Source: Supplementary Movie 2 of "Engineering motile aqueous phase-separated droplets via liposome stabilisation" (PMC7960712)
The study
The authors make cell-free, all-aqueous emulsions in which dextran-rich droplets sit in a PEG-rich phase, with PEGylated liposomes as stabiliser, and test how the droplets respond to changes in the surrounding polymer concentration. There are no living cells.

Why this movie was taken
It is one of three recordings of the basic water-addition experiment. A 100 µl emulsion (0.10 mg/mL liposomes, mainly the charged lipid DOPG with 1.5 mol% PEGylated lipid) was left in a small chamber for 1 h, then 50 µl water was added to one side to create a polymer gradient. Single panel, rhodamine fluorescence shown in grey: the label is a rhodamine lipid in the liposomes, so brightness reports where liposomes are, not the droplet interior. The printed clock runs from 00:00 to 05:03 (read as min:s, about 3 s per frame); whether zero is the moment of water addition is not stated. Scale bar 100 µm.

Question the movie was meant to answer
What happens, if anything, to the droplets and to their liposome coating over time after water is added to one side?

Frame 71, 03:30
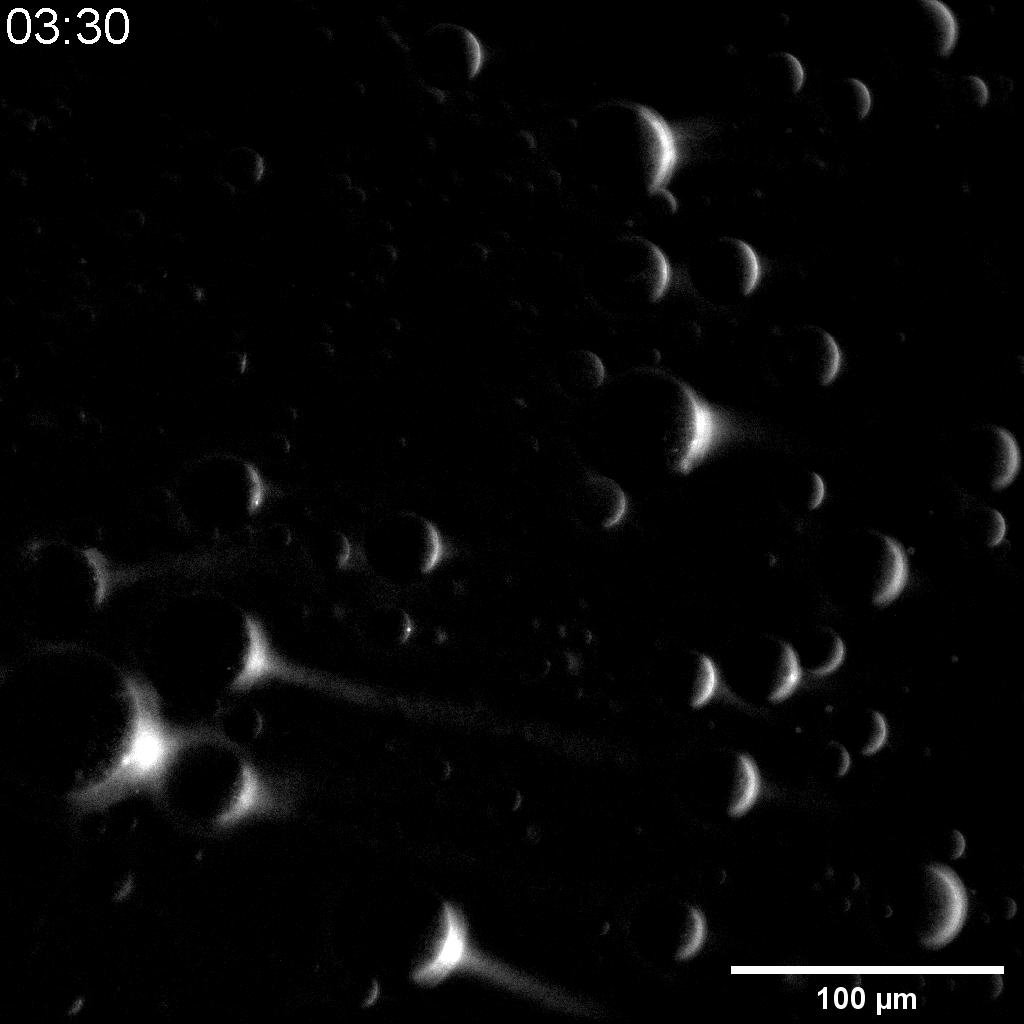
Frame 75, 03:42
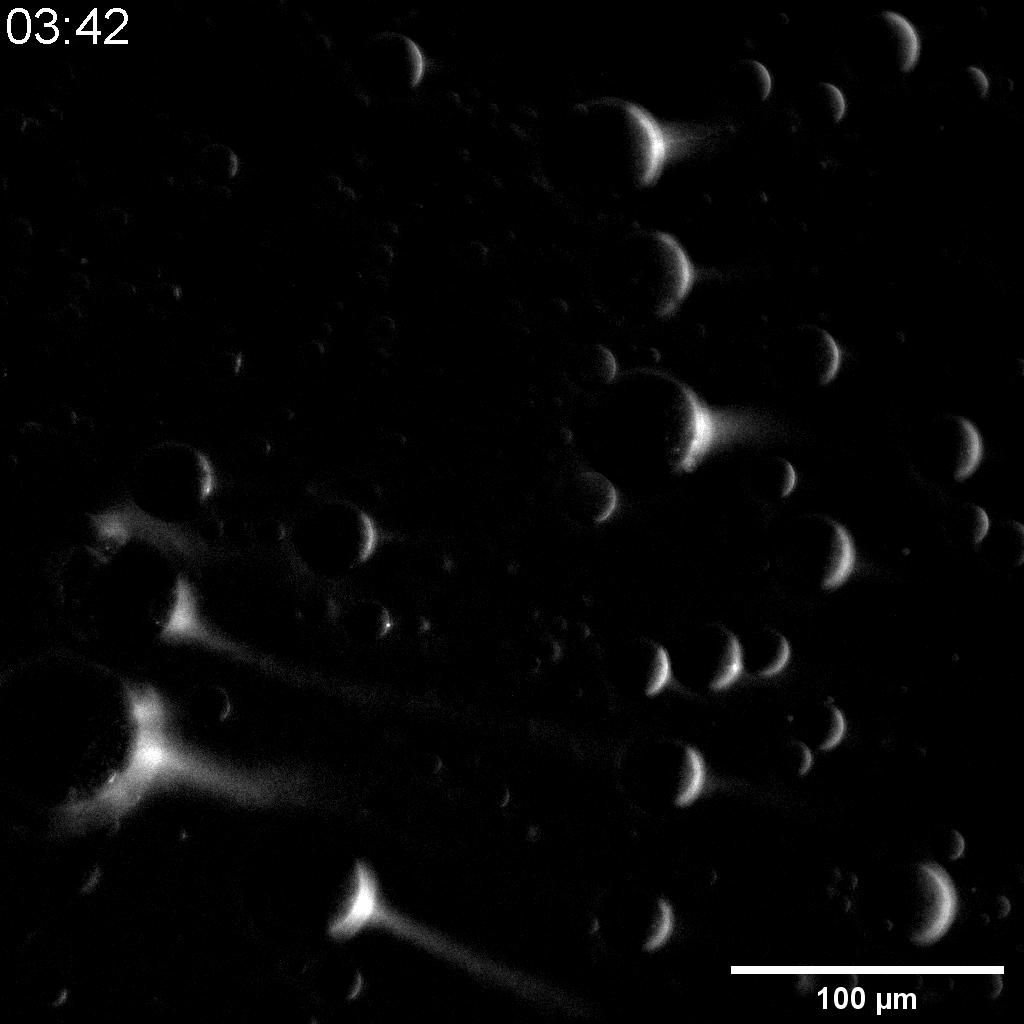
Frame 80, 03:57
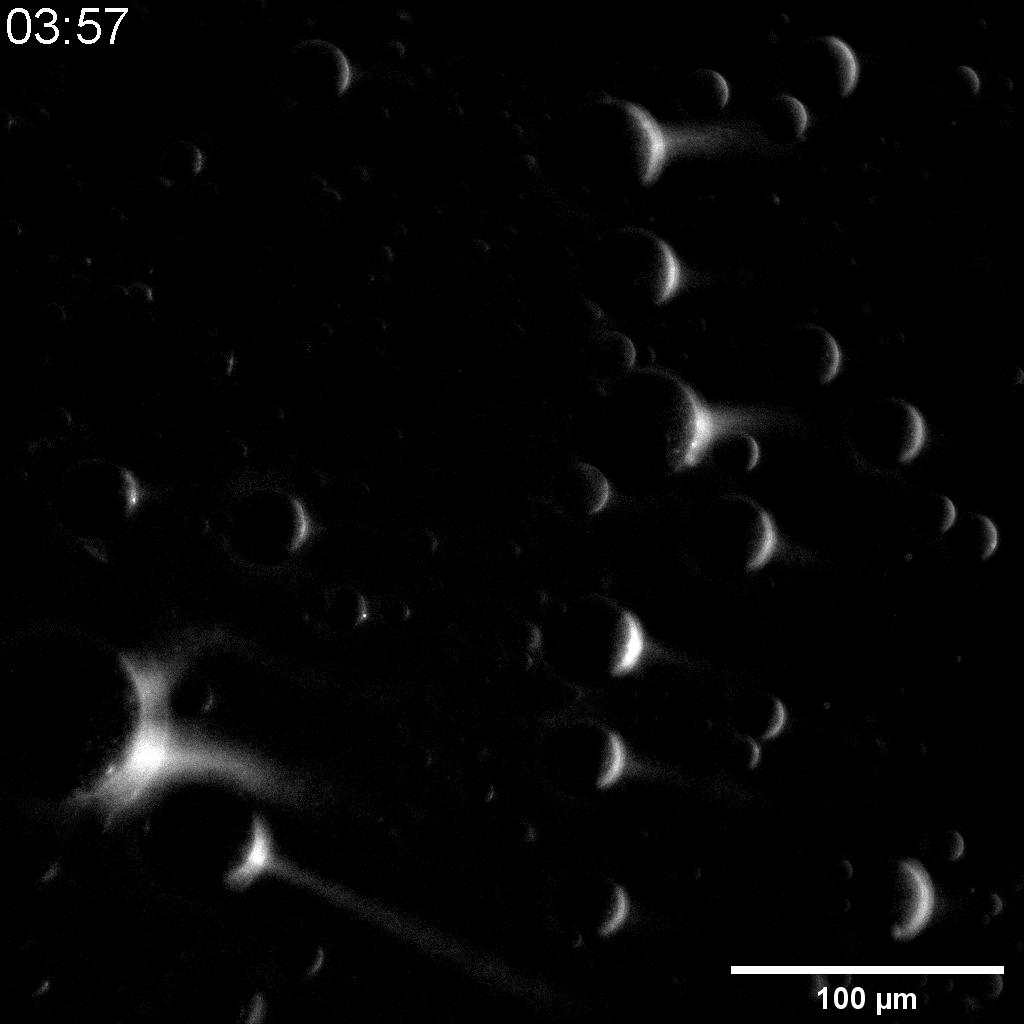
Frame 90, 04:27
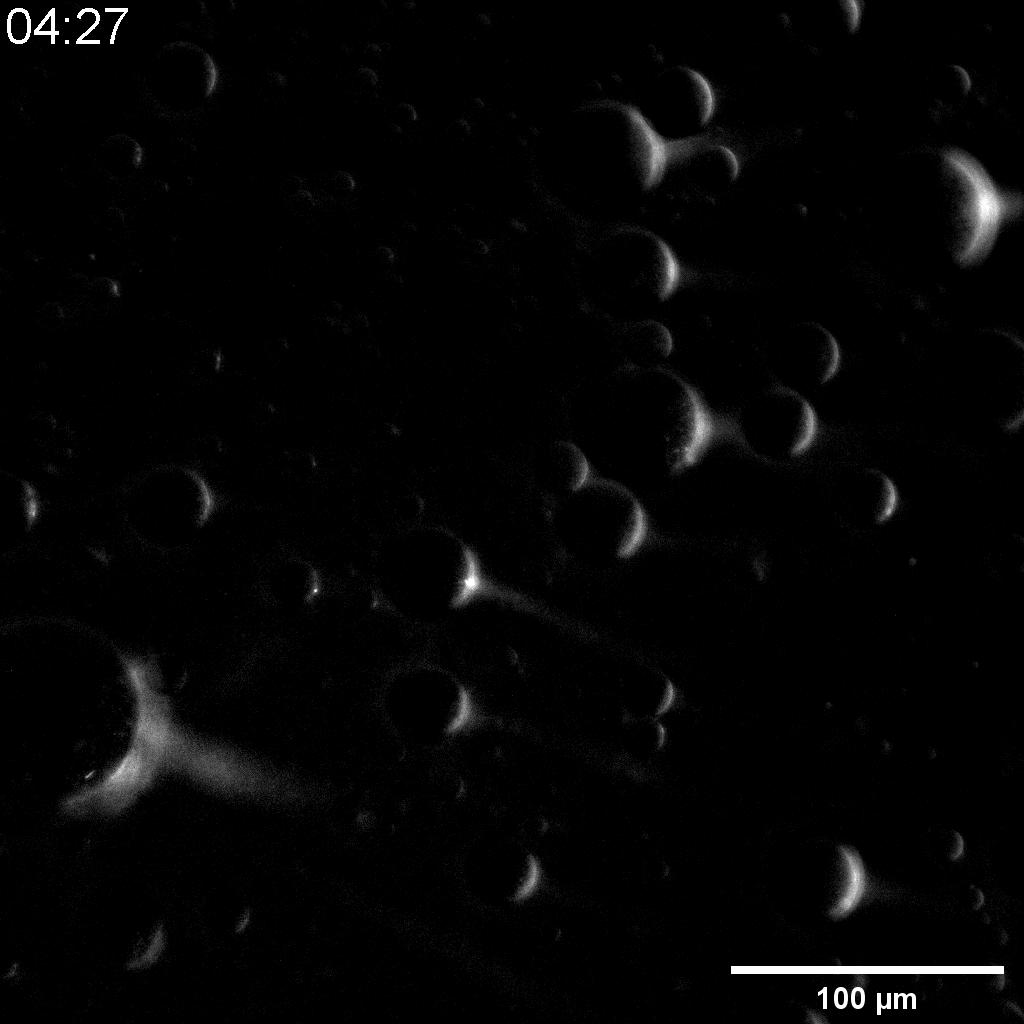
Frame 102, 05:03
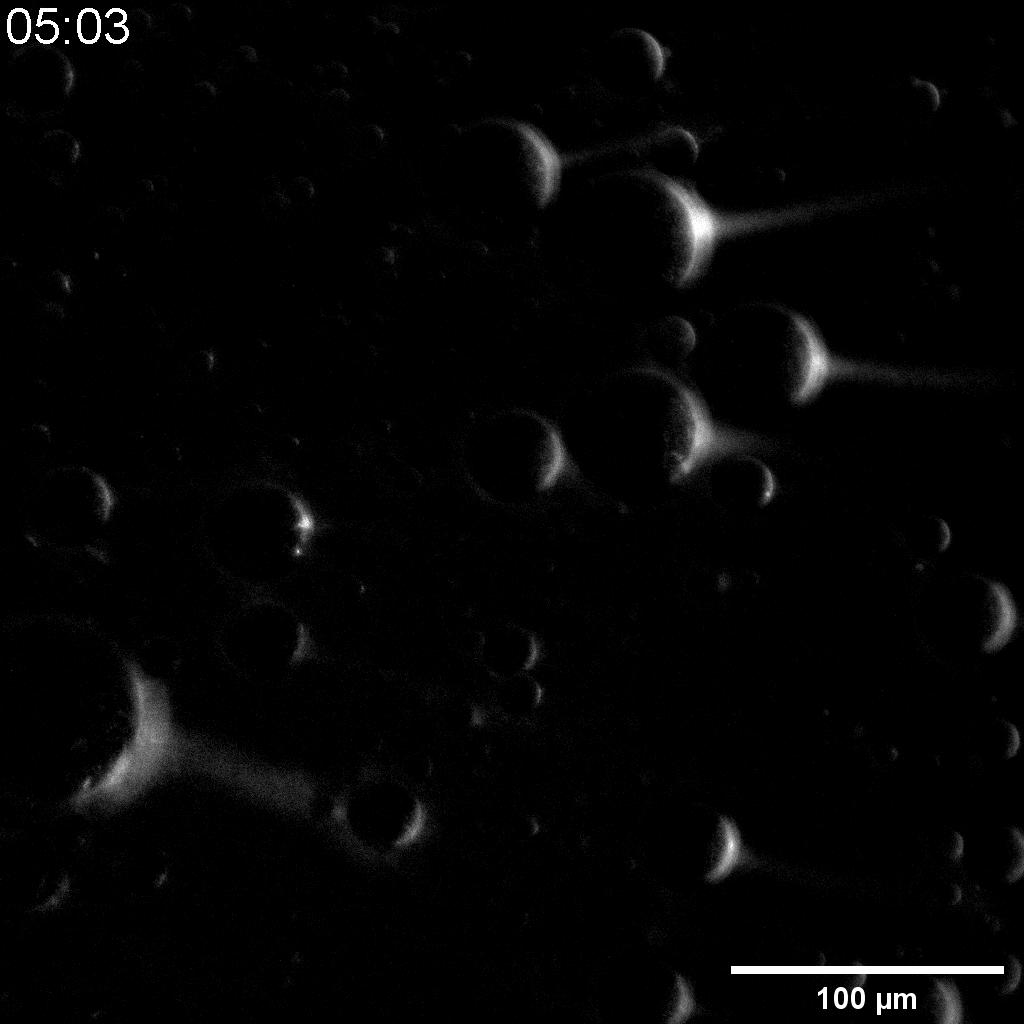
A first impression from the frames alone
A small capped droplet is carried backward along a droplet that does not travel. Seen: the central droplet stays in place within a few µm while a small capped neighbour moves from its front flank toward its rear, tens of µm over about 90 s, opposite to the shared migration. The plume behind the central droplet persists. Inference: its interface is still flowing rearward and dragging outer fluid, so a held Marangoni droplet acts as a micropump. The small droplet is a natural tracer of that flow, and its own forward drive must be weaker than the drag.

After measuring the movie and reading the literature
Small droplet reverses beside a stuck large one
One small droplet that had been swimming forward past a large stuck droplet stalled and then drifted about 40 µm back, within a wider zone where most small dim droplets also drift backward; whether the stuck droplets pump the liquid or the whole chamber is circulating is not settled.

First, what is missing. One plane gives no depth, there are no neutral beads, and 0 of 4 other movies opened shows a clear repeat. The one available test of the host as pump, a fall of the backward drift with distance from it, came out against: 13 of 22 track-windows are backward within 10 µm and 29 of 41 at 35-55 µm.

What is seen is firm but is one event. After water is added, capped droplets migrate left, while several large ones stay. Beside one of these, whose cap keeps within 3 px in x over frames 71-101, a small capped droplet first swam forward about 31 µm, stalled for about 30 frames (about 90 s), and then moved back about 40 µm at 0.3-0.5 µm/s in frames 66-101. The return begins about 9 s after the large droplet fused with another. With one event, and no clear rise of the plume just after it, the timing shows no cause.

It is not stage drift. In frames 66-82, 29 of 38 tracks of similar brightness go forward, 7 are still, and only the focal droplet and a feature on the host's cap go back. But the focal droplet is not alone among dimmer ones: in frames 1-60, 88% of 56 dim tracks just in front of the fixed row drift backward, against 13% of 68 farther ahead. Behind the row 46% of 39 do, with a median near zero. An uncapped speck also moves rearward past the host. The zone weakens later, while the focal droplet keeps moving.

The most likely reading, about 50%, is that fixed droplets as a row still carry a front-to-rear Marangoni flow. The paper draws such a flow, though it also says the interface is immobilised before motion starts. Further points against the single host as pump: a comparable droplet on its lower flank moved forward, and the focal droplet runs in a channel between two fixed droplets and ends farther from the host. A return flow at another height is a serious rival, about 35%; the paper does not exclude convection.

The nearest paper I opened is the source itself. I saw Figs 3 and 4, and parts of the text and supplement; Figs 1, 2 and 5 stayed unopened because all calls were used. Held Marangoni bodies that pump fluid are known from abstracts such as PMC5374461. What is left as new is one reversal and a local zone of backward drift. The deciding test is neutral beads at several heights around one isolated stuck droplet, and with none present.

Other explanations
1) Chamber-scale return flow or convection at another height: about 35%. For: backward drift from frame 1, reaching 55 µm and more from the host without decay, forward and backward droplets side by side, 46% of 39 dim tracks behind the row also backward; the paper does not exclude convection. Against: 24-29 of 38 similar-brightness tracks go forward and the drift is strongest just ahead of the fixed row. 2) Flow from large free droplets passing or arriving: about 10%; they pass during frames 71-102, but backward motion begins at frame 66, before the large pair arrives at frames 90-102. The droplet that fused at frames 62-63 arrived just before the reversal, so a disturbance from it is not excluded. 3) Fading self-drive alone: under 5%; it would stop the droplet, not send it backward with its cap still on the right. 4) Stage drift, splicing or mistaken identity: very unlikely.

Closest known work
Nearest paper opened: PMC7960712 (the source; passages and Figs 3-4). Same: front-to-rear Marangoni flow around capped droplets. Left as new: one capped droplet reversing beside a stuck one, within a zone of backward drift. No other paper was opened. Seen only as search-list abstracts: PMC5374461, Marangoni flow around a fixed vapour microbubble described by a stokeslet (same idea of a held body pumping fluid; heated, far faster); PMC6190310, liquid-metal droplet pumping electrolyte; PMC10975955, immobilised micromotor as electro-osmotic micropump; PMC12004900, self-propelled droplets with an arrested state; PMC11082165, condensate droplets swimming along gradients. None of the seven searches returned the same case.

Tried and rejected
Template matching with a small window drifted on the focal droplet after frame 90; replaced by blob tracks. Distance dependence around the single host found no fall-off, which counts against the host as sole pump. Apparent rearward texture on a fixed droplet in Movie 6 came out of the tracker but was not visible in frames, so it is not used. Optical flow on Movie 7 was dominated by moving clouds. Backward counts in Movies 1, 3 and 6 were not used because of noise tracks and differing axes. Plume brightness before and after fusion gave no clear rise. One distance script failed and was rerun.

